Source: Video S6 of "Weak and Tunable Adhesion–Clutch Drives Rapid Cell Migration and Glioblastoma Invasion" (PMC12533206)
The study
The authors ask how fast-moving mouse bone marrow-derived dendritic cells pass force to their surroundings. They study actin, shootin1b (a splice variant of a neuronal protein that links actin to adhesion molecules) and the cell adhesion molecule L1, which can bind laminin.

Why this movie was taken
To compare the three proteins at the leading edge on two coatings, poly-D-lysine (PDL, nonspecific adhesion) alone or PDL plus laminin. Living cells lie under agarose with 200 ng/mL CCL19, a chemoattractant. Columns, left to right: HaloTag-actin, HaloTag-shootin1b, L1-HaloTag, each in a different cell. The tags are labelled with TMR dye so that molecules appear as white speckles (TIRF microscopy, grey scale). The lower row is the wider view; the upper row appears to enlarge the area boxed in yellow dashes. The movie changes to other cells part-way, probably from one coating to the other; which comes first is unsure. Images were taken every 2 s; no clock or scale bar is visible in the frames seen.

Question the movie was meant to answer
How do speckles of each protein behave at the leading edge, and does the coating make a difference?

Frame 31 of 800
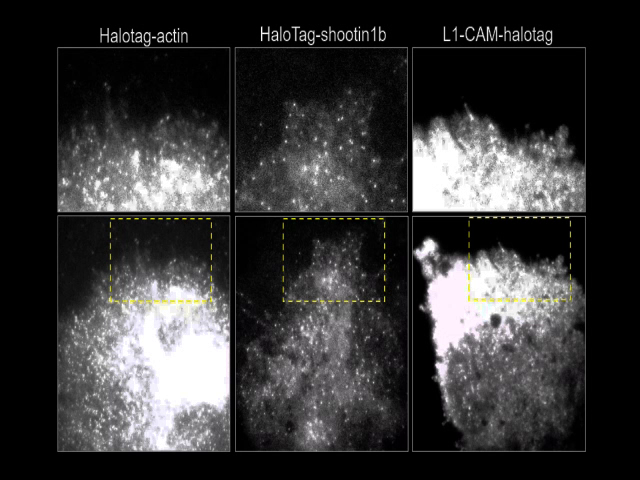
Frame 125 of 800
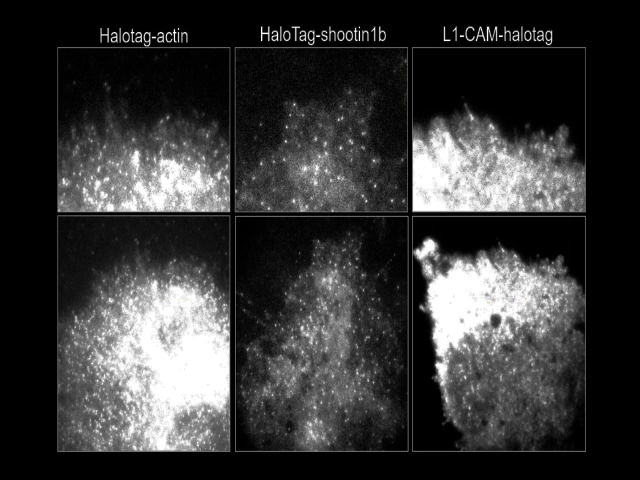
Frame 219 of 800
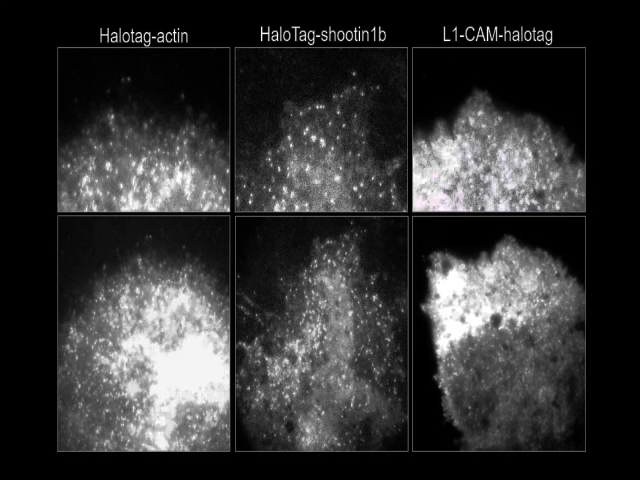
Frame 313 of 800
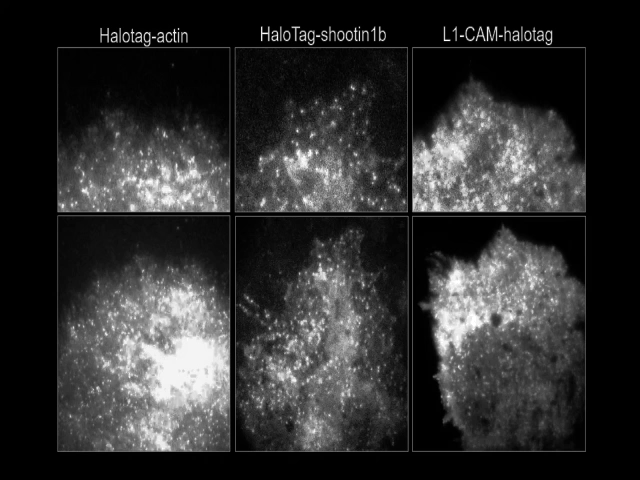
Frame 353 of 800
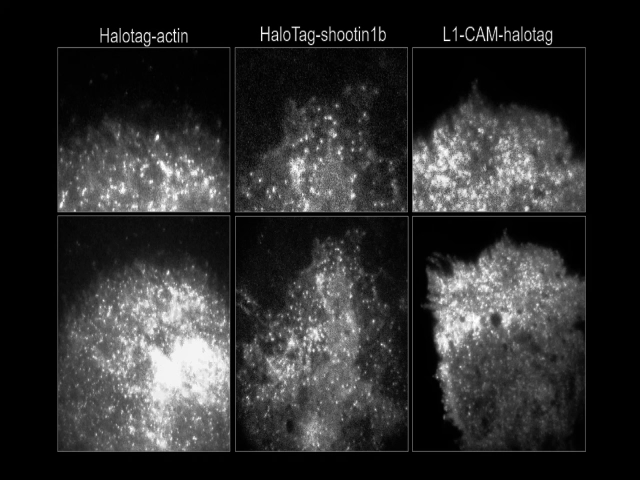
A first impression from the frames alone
Sharp, stationary border divides an L1-bright front from an L1-dim rear. The L1 signal drops abruptly along an oblique border crossing the cell. The border stays in nearly the same place while L1 puncta stream rearward in front of it and the front edge advances and retreats. Diffusing or flowing membrane protein would normally blur such a step. Inference: possibilities are a lamellipodium-lamellum boundary, a step in membrane-glass distance, a membrane fold, or a zone where L1 is retained in front and removed or released at the border. The notes do not explain it.

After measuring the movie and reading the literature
L1 brightness step where backward flow fades
In one dendritic cell on laminin, the adhesion protein L1 looks about two and a half times brighter in the front than behind an oblique line, and its speckles have already slowed strongly on approaching that line; what causes the step is untested.

The first reader saw a sharp, still border between an L1-bright front and an L1-dim rear, and found it puzzling because L1 puncta stream towards it. The step is real in the single L1 cell on laminin (1 of 1) and visible in the published still, Fig 2C. Over about 160 s of moving images the front stays 2.4-2.5 times brighter than the rear, and the border drifts back only about 0.7 um. Most of the fall takes about 2 um, the full 90-10% fall 3-6 um. The far left front is clipped white early on.

What cannot be settled comes first. There is no membrane dye, contact image or photoactivation. My test of whether puncta cross the border failed its own control: tracks were too short to cross comparison lines even in flowing zones. Whether L1 crosses is therefore unknown.

The streaming is real but fades. Measured from the local border, puncta move at 2.4 um/min far in front, 1.1, then 0.7, then about 0.4-0.8 within 3 um of the line, and 0.1-0.3 behind it. The decline is gradual and happens mostly before the border; I cannot resolve a change at the border itself. Pasted-in front motion was recovered in the rear, so the lack of comparable flow there is meaningful. A step in slowly moving material is less surprising, though unseen diffusing L1 could still blur it.

If the rear were simply farther from the glass or less lit, it should bleach more slowly. It does not: the front keeps 0.74 and the rear 0.68. This favours a difference in the amount of L1 or membrane, although exchange with a shared pool could mask the effect. Against simple pile-up by flow, front brightness is roughly flat while speed falls threefold.

I favour a limit between a flowing peripheral lamella and a quiet region under the cell body (about 0.45, inferred). Two overlapping cells or a fold is the strongest rival (0.28), and nothing here excludes it. An active barrier or removal zone is possible but unsupported.

The only other L1 cell, on PDL, has a bright body and dim front; Video S7 has no L1. The paper pictures the cell but analyses only leading-edge speckle speed; the supplementary images could not be displayed. Inward slowing at a lobed boundary is known for fibroblast actin (PMC2535565); what remains is one unexplained L1 step in one cell. A membrane dye with interference reflection in several L1 cells would decide.

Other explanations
1. Two overlapping or abutting cells with different L1 expression, or a large fold: 0.28. FOR: lobed border, different texture, little flow behind, and slightly unequal bleaching. AGAINST: Fig 2C presents one cell; no free outline of a second cell seen. Not excluded, no test possible here.
2. Step in membrane-glass distance: 0.12. FOR: common in TIRF. AGAINST: 2.4-fold weaker excitation predicts about 0.88 remaining in the rear when the front keeps 0.74 (inference); measured 0.675. Exchange with a shared pool or focus drift could mask this.
3. Illumination or pre-bleach edge: 0.05. AGAINST: same bleaching result against illumination; irregular outline. Pre-bleached immobile L1 remains conceivable.
4. Active L1 zone with a barrier, or removal at the border: 0.10. FOR: flat front brightness despite slowing flow needs some loss or diffusion. AGAINST: no removal event seen; crossing test uninformative.
Saturation exaggerates the left part but does not create the step.

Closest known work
Nearest opened: PMC2535565: actin flow in spreading fibroblasts changes abruptly at a festooned lamellipodium/lamellum boundary set by focal adhesions. Same: inward slowing of flow and a lobed boundary with texture change. Differs: actin, focal adhesions, no step in a transmembrane protein; here the slowing is gradual. Left as new: only the 2.4-fold L1 step, in one cell.
PMC12533206 (opened): same cell pictured, step not discussed.
PMC3817099 (opened in passages): L1-containing vesicles near growth-cone central domains. Same: zoned handling of L1. Differs: vesicles, neurons, no surface step.
PMC6080949, PMC10875621 (not opened; abstracts): shootin1-L1 and DCC clutches in growth cones.
L1 uptake at the growth-cone centre with recycling to the front is recalled only; searches 21 and 22 did not return it.

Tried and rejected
Raw image correlation underestimated flow because of fixed dark holes; replaced by moving-only correlation and tracking. The crossing test was withdrawn: it gave zero on control lines in flowing zones too. My earlier claim that flow stops at the border was narrowed: it fades several um ahead and the change at the border is unresolved. Moving-only correlation for the laminin actin and shootin1b cells fell to noise away from the front, so whether their flow stops at similar depth is unknown. Per-column sigmoid widths too scattered. Distance or illumination step disfavoured by bleaching. Simple pile-up by flow disfavoured by flat front brightness. Searches 18-20, 23 and 27 gave no matching L1 step.

